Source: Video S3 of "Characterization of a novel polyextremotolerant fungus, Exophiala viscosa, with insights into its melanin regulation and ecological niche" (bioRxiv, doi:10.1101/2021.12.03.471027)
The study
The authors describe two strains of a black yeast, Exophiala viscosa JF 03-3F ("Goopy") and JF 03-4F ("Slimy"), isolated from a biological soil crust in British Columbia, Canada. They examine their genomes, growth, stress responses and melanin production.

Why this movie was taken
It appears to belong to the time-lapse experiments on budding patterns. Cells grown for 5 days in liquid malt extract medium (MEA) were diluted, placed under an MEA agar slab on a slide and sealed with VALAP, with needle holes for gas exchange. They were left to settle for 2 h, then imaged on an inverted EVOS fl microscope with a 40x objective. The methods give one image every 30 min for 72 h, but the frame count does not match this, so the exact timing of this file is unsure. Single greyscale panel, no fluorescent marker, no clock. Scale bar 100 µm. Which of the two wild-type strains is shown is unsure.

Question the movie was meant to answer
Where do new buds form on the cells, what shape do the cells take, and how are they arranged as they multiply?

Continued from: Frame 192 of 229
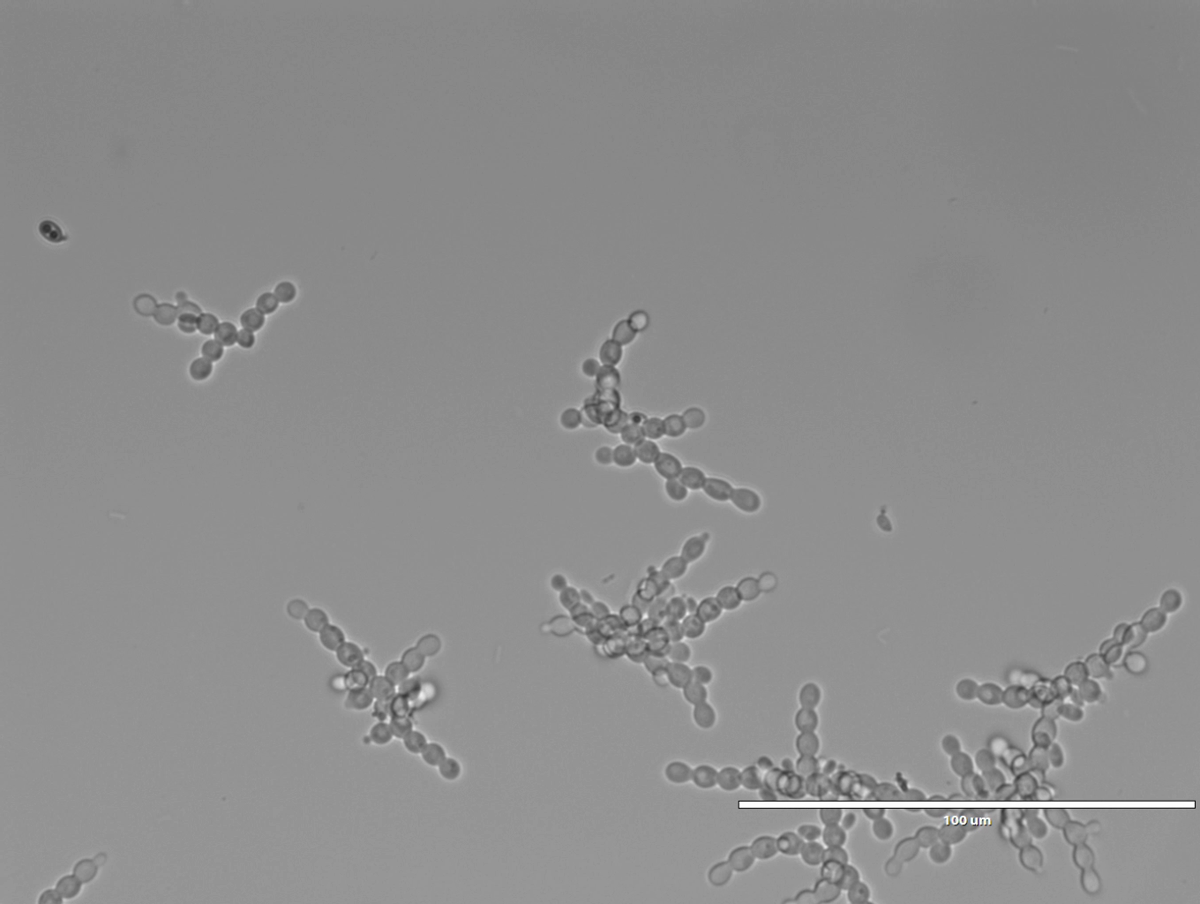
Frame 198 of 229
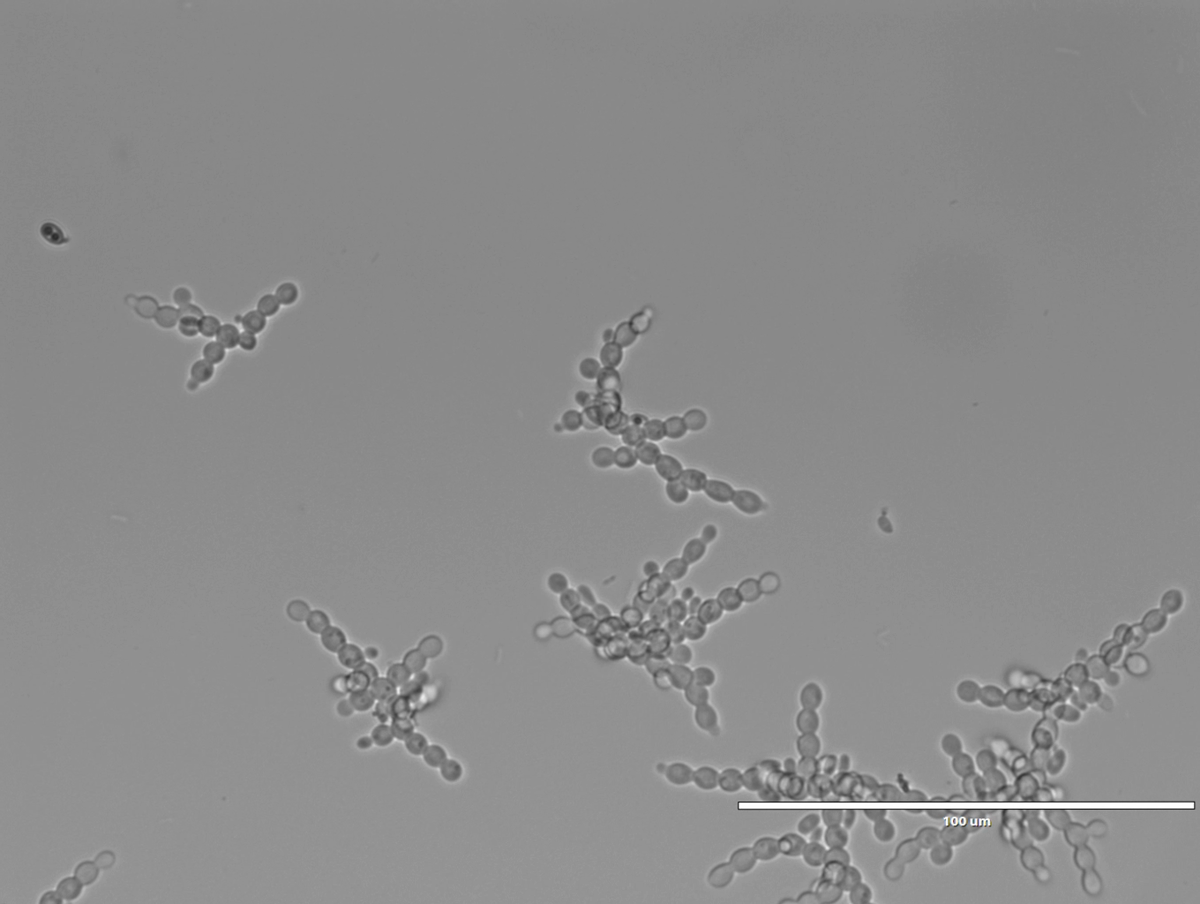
End growth and side growth now advance together, so the clusters gain tips and fill in behind them. In the chain with the upper dark body, the pale end cell buds at its free pole while a small bud appears beside the junction just behind the next cell. If that next cell is the parent, it has re-entered the cycle about when its daughter first budded, so the mothers' delay varies, as the pair at the scale bar had already suggested. The same chain buds from its left side cell, and its long lower end becomes pointed.

In the lone row, the left and lower ends bud, the flank bud swells from about 2 to 4 µm, and a small bud forms near an inner junction of the right arm, whose end cell stays unbudded. The irregular group's buds near inner junctions enlarge. The trio's upper and left buds fill out as its lower arm sharpens, so its arms remain out of phase.

No hyphae form, and the isolated dark bodies remain inactive.

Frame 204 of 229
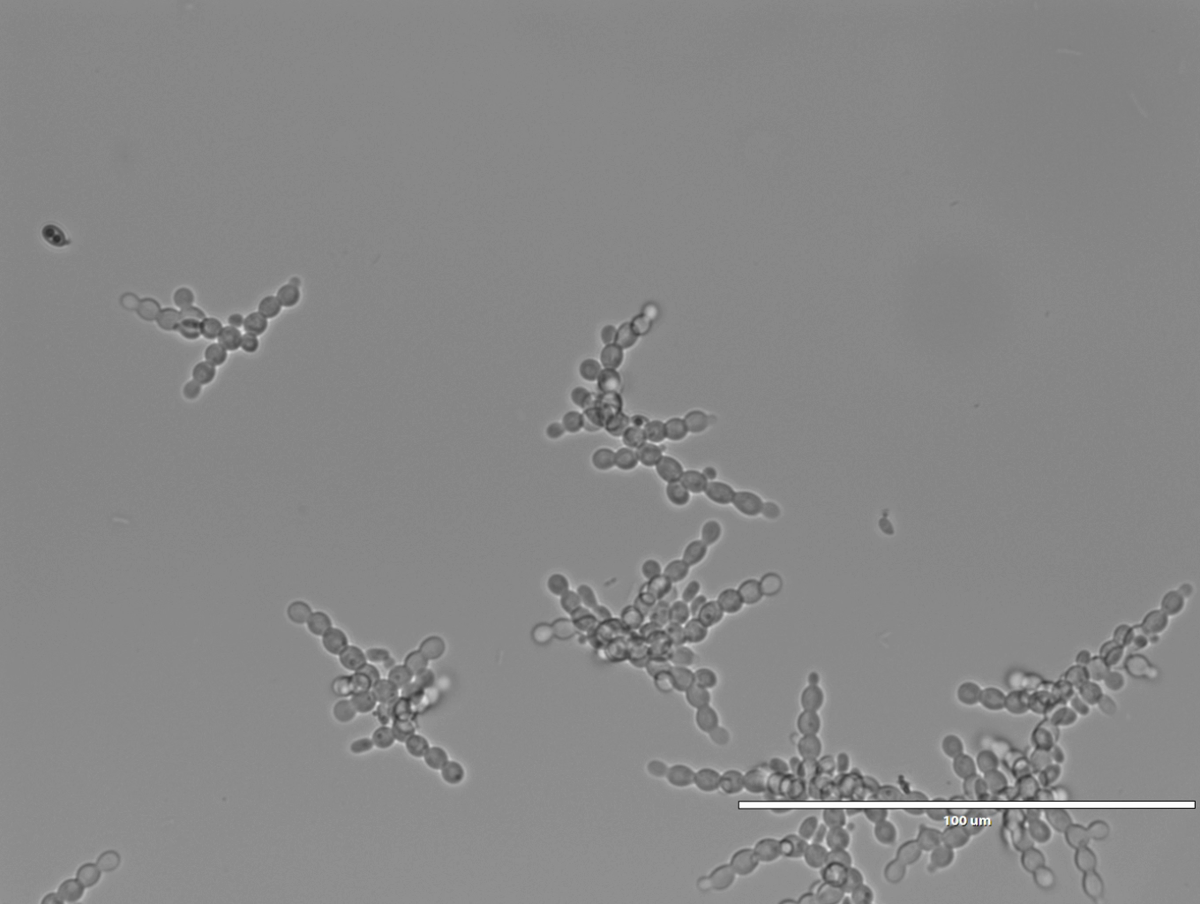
Nearly every colony arm moves forward one stage: pointed tips become buds and small buds fill out, so both tip and side polarity sites are supplying daughters. By the upper dark body, the long lower end's point becomes a bud, the short right arm buds at its tip, and the pale cell's bud and the side bud behind it enlarge. A new flank bud also forms beside a junction behind the long tip. Either adjoining cell could be its parent, so it does not settle how long mothers wait.

In the lone row, the right end cell finally buds, after the bud near that arm's inner junction had begun; a tip cell does not always precede older cells. The trio's lower arm buds while its right and left ends pause.

Two side buds in the irregular group lengthen into ovals. One points into open space, so crowding alone cannot explain this; polarized growth probably lasted longer. No hyphae form, and the isolated dark bodies stay inactive.

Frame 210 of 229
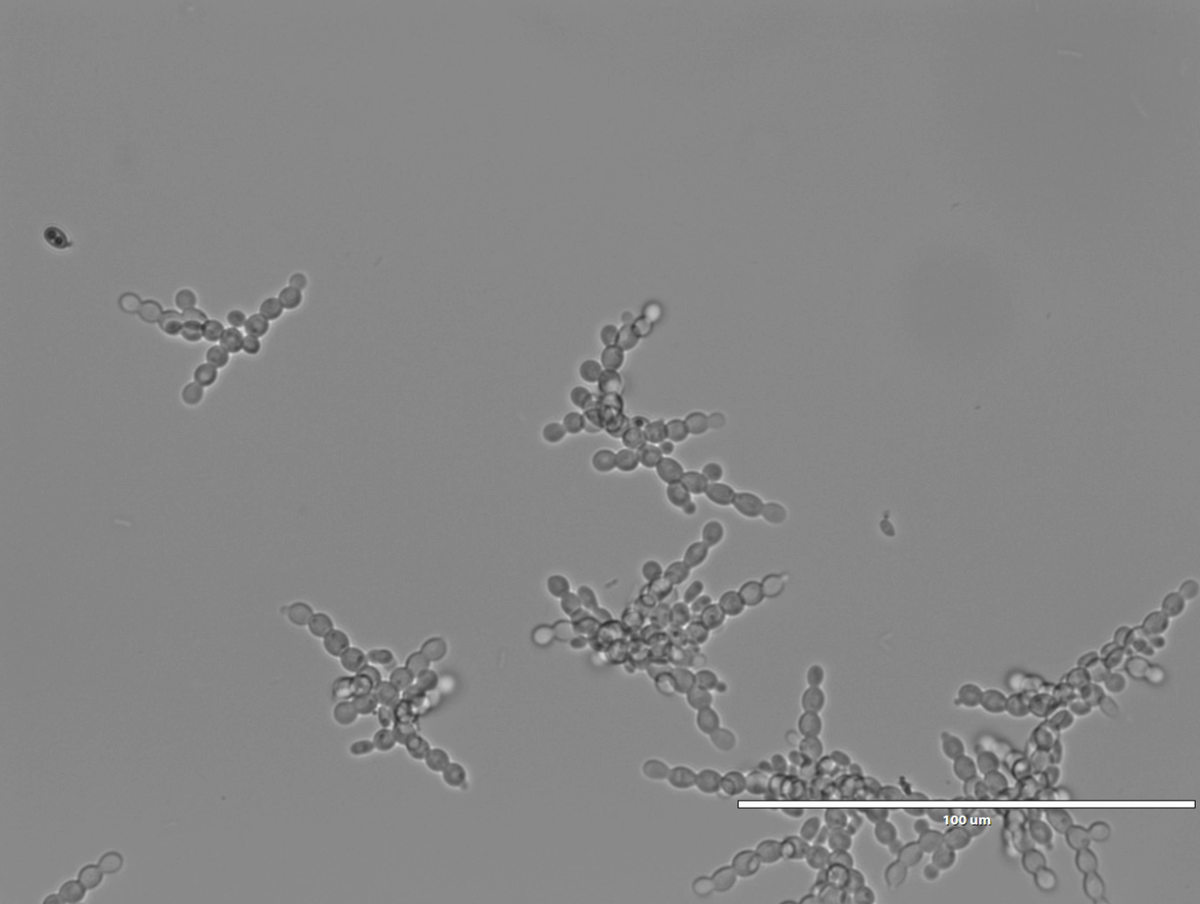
Buds started in the last interval are now being filled out, while other full-grown end cells set up new polarity sites. By the upper dark body, the long arm's end bud and the flank bud behind it enlarge together, and the right arm's point becomes a bud. The oval side daughter on that long arm now buds outward, so it has become a branch axis of its own, as earlier side daughters did. Another small bud appears beside the junction behind the pale end cell; its parent is unclear.

Both long ends of the irregular group become pointed in the same step. The trio's right end also sharpens while its left end, which filled out alongside it earlier, does not, so similarly aged ends are drifting apart. The trio's lower tip swells and a small side bud forms behind it. The lone row's right-end bud and inner side bud both fill out.

No hyphae form, and the isolated dark bodies stay inactive.

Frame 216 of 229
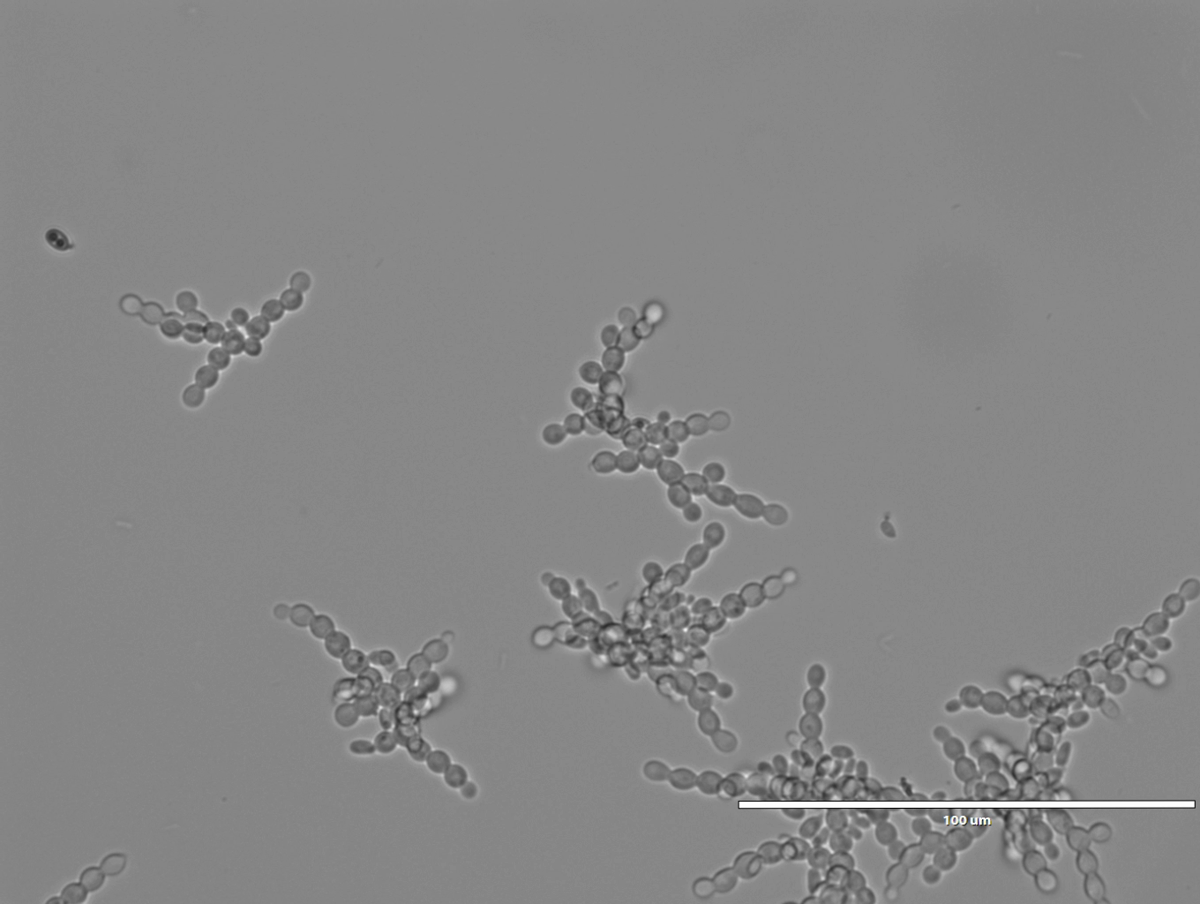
The tips that had sharpened now become buds, so a point again predicts the site of the next daughter. In the irregular group both long ends make this change together, and the shorter upper-right arm adds a small terminal bud. The trio's right-end point rounds into a bud. Its upper-left end, which I noted as lagging, also buds, as does a cell beside it, so the two ends are offset rather than one being arrested.

By the upper dark body, buds already begun fill out: the right arm's tip, the side daughter's outward bud and the bud behind the pale end cell. A small flank bud appears on the right arm, and the lower-left end sharpens. The lone row's right-end bud reaches nearly full size. Its ends show no new bud, but a small one appears in the inner cleft of that row, close to the side bud that has just filled out there. The old inner cells are therefore dividing while the tips wait, and this cleft may be supplying daughters repeatedly, though its parent cell is hidden.

No hyphae form, and the isolated dark bodies stay inactive.

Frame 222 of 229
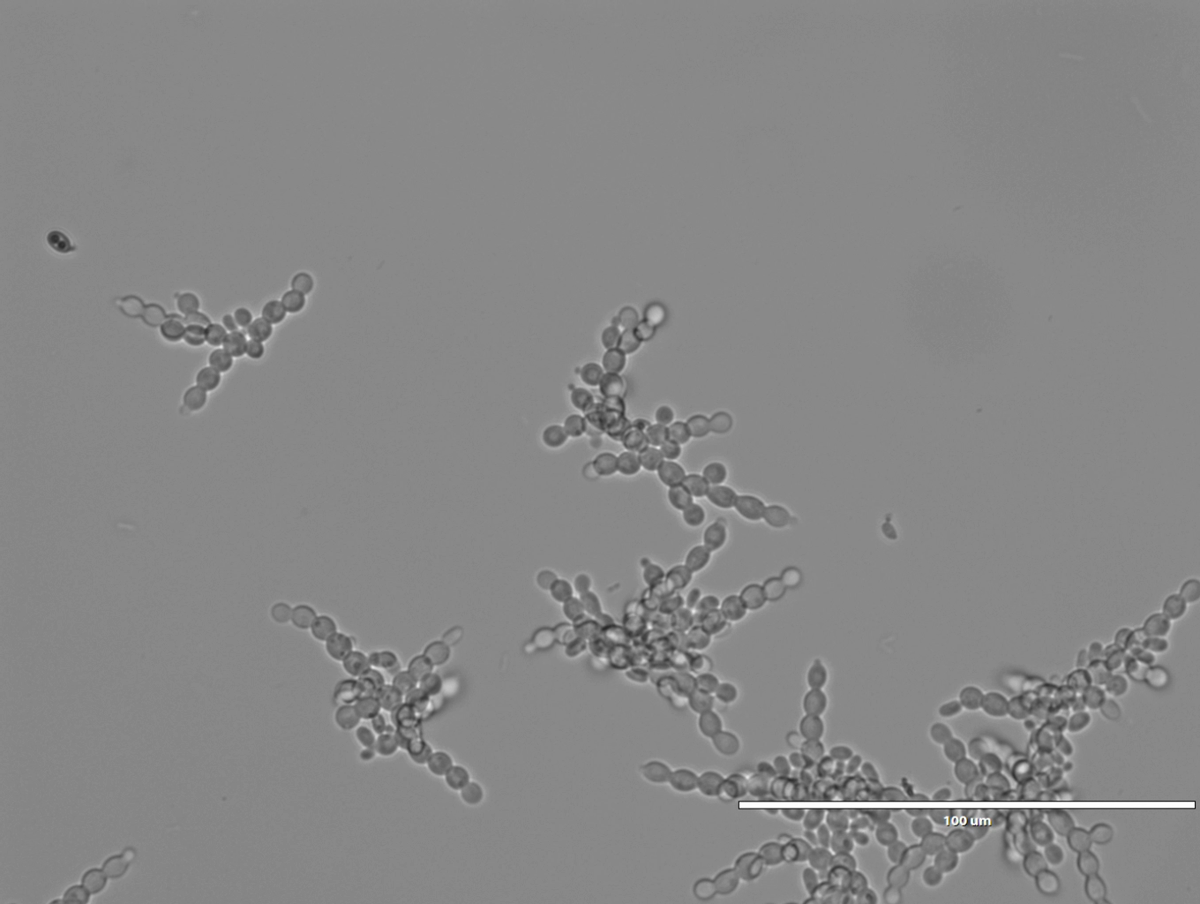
One bud site now makes a second daughter. On the lower side cell of the irregular group, a small round bud appears at the place where a narrow oval daughter had just filled out, and that daughter swings aside. The new bud probably pushes it, and its neck must be weak or already cut. Members of *Exophiala* are characterized by annellidic cells, which make conidia successively at one point (PMC9836470), so this cell may be behaving as a conidium producer rather than a chain builder; no wall rings can be seen here.

The lone row's inner cleft fits the same idea: the bud begun there lengthens into a narrow oval while another small bud appears beside it. Meanwhile its left and lower ends and an upper side daughter become pointed. The right end, whose daughter has only just filled out, does not, so a newborn cell probably needs time to mature before setting up its own polarity site.

By the upper dark body, the lower-left point becomes a bud, the right arm's flank bud swells from about 2.5 to nearly 4 µm, and the long arm's end sharpens, as do two left side cells. The trio's right and upper-left buds fill out while its pale left end buds and its upper arm and a nearby side cell begin. The irregular group enlarges both long-end buds, and its upper-right bud lengthens into an oval. No hyphae form, and the isolated dark bodies stay inactive.

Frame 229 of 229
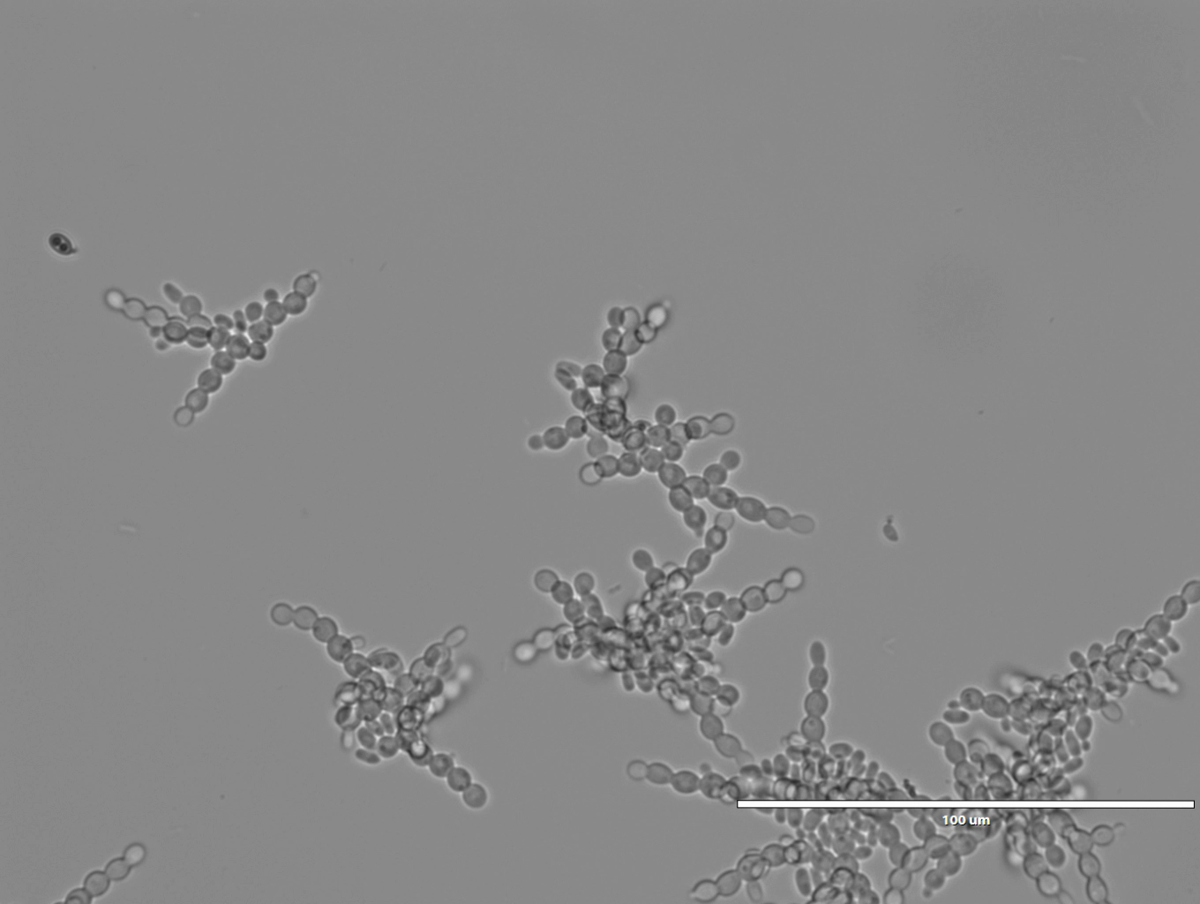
Two kinds of daughter are now being made: round ones at the chain tips and small, narrow ones along the old inner cells. In the irregular group the second bud at the reused site lengthens into another narrow oval, roughly 5 by 2.5 µm, lying beside the first. The lone row's inner cleft now holds several such cells, and more small buds appear on its right arm and beneath its left arm. They look more like conidia than like chain-building cells, although crowding could also narrow them.

Newborn end cells pause and then bud, which fits a maturation period. The lone row's right end, which held back last interval, now carries a small terminal bud, while its left and lower points have become round daughters and its upper side daughter's point an elongated oval. The trio's recently filled right and upper-left ends show no new buds.

By the upper dark body, the long arm, side daughter and left side cells enlarge their buds, and the left end buds. The trio's upper, left and side buds fill out, and its lower arm extends toward the scale-bar cluster. Its upper tip nears the colony above, so later contacts need not mean kinship.

Overall, daughters bud distally first, then older cells bud from their flanks, sometimes beside necks and sometimes not, leaving branched chains without hyphae. The isolated dark bodies never visibly bud.

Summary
*Exophiala viscosa* multiplies here by polarized budding followed by incomplete separation: a cell concentrates growth at one cortical site, tapers, forms a bud, and the daughter swells while usually staying attached. The file holds 39 distinct images, each shown for six frames, so steps shared by unrelated clusters are the sampling interval, not synchrony. If the stated 30 min interval applies, the movie spans about 19 h, but that is not confirmed. At frame 1 the cells are sparse, either single or in small groups. By frame 36 most round cells have budded, and daughters rebud at their far poles, making chains. From about frame 43 older cells rebud on their outer sides, so chains extend both ways. From about frame 85 inner cells bud from their flanks, and by frame 126 side daughters extend as branches. By frames 198–229 the colonies are branched clusters with projecting chains and crowded, partly out-of-focus centres lined with small narrow cells, and some touch or nearly touch. No hyphae form. Cdc42-type polarity, actin transport and turgor probably drive each bud, as in other yeasts, but no marker shows them.

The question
The movie answers the question partly: clearly for shape and arrangement, less so for bud site. Daughters place their first bud mainly at the pole opposite their birth site (frames 25–78). Mothers are less strict: of five measured second buds, two lie nearly in line with the first and three lie about 45–65° off that line (frames 43–109), so budding is only loosely bipolar. Later buds arise on flanks, some beside necks and others midway between them (frames 85–139). Cells are round to oval, with brief points before buds, and many small, narrow ovals form around old inner cells late on. They stay attached as chains, then branched clusters (frames 133, 198 and 229). Overlap hides many late parents. One cell in the irregular group appears to use the same site twice (frames 187–229), but scar staining would be needed to prove it.

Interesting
1. The late flank cells are narrower, about 2–3 by 4–5 µm, than the nearly 5 µm wide chain cells. One site in the irregular group makes two of them in succession, the first swinging aside as the second grows, and the lone row's inner cleft collects several. Because *Exophiala* is characterized by annellidic conidiogenous cells (PMC9836470), these could be conidia. I am fairly sure of the size difference and the succession, less so of the cause; crowding is another explanation. Calcofluor or chitin staining, electron microscopy of necks and single-cell tracking would test this.

2. Daughters bud about five to six images after they appear, in several lineages. In the lone row, mothers take about ten to eleven images between their first two buds, matching its counts of 1, 2, 3, 5 and 8. This reverses *Saccharomyces*, where mothers pass Start sooner than daughters (PMC2756959). It is not universal: the scale-bar mother rebuds about five images after her first bud, together with her daughter. Confidence is moderate. Pulse-labelled walls and a nuclear marker at known intervals would separate cycle delay from slow site selection.

3. The isolated dark bodies never visibly bud; the one in the upper-left corner keeps the same outline, about 6.8 by 4 µm, throughout. Darkness alone does not mean inactive, because the small, dark lone cell swelled from about 3.4 to 4 µm and then founded the lone row. The inactive bodies may be dead, dormant or heavily melanized. That they do not bud here is fairly certain; why is not. Viability stains, longer culture and a melanin-deficient strain would help.

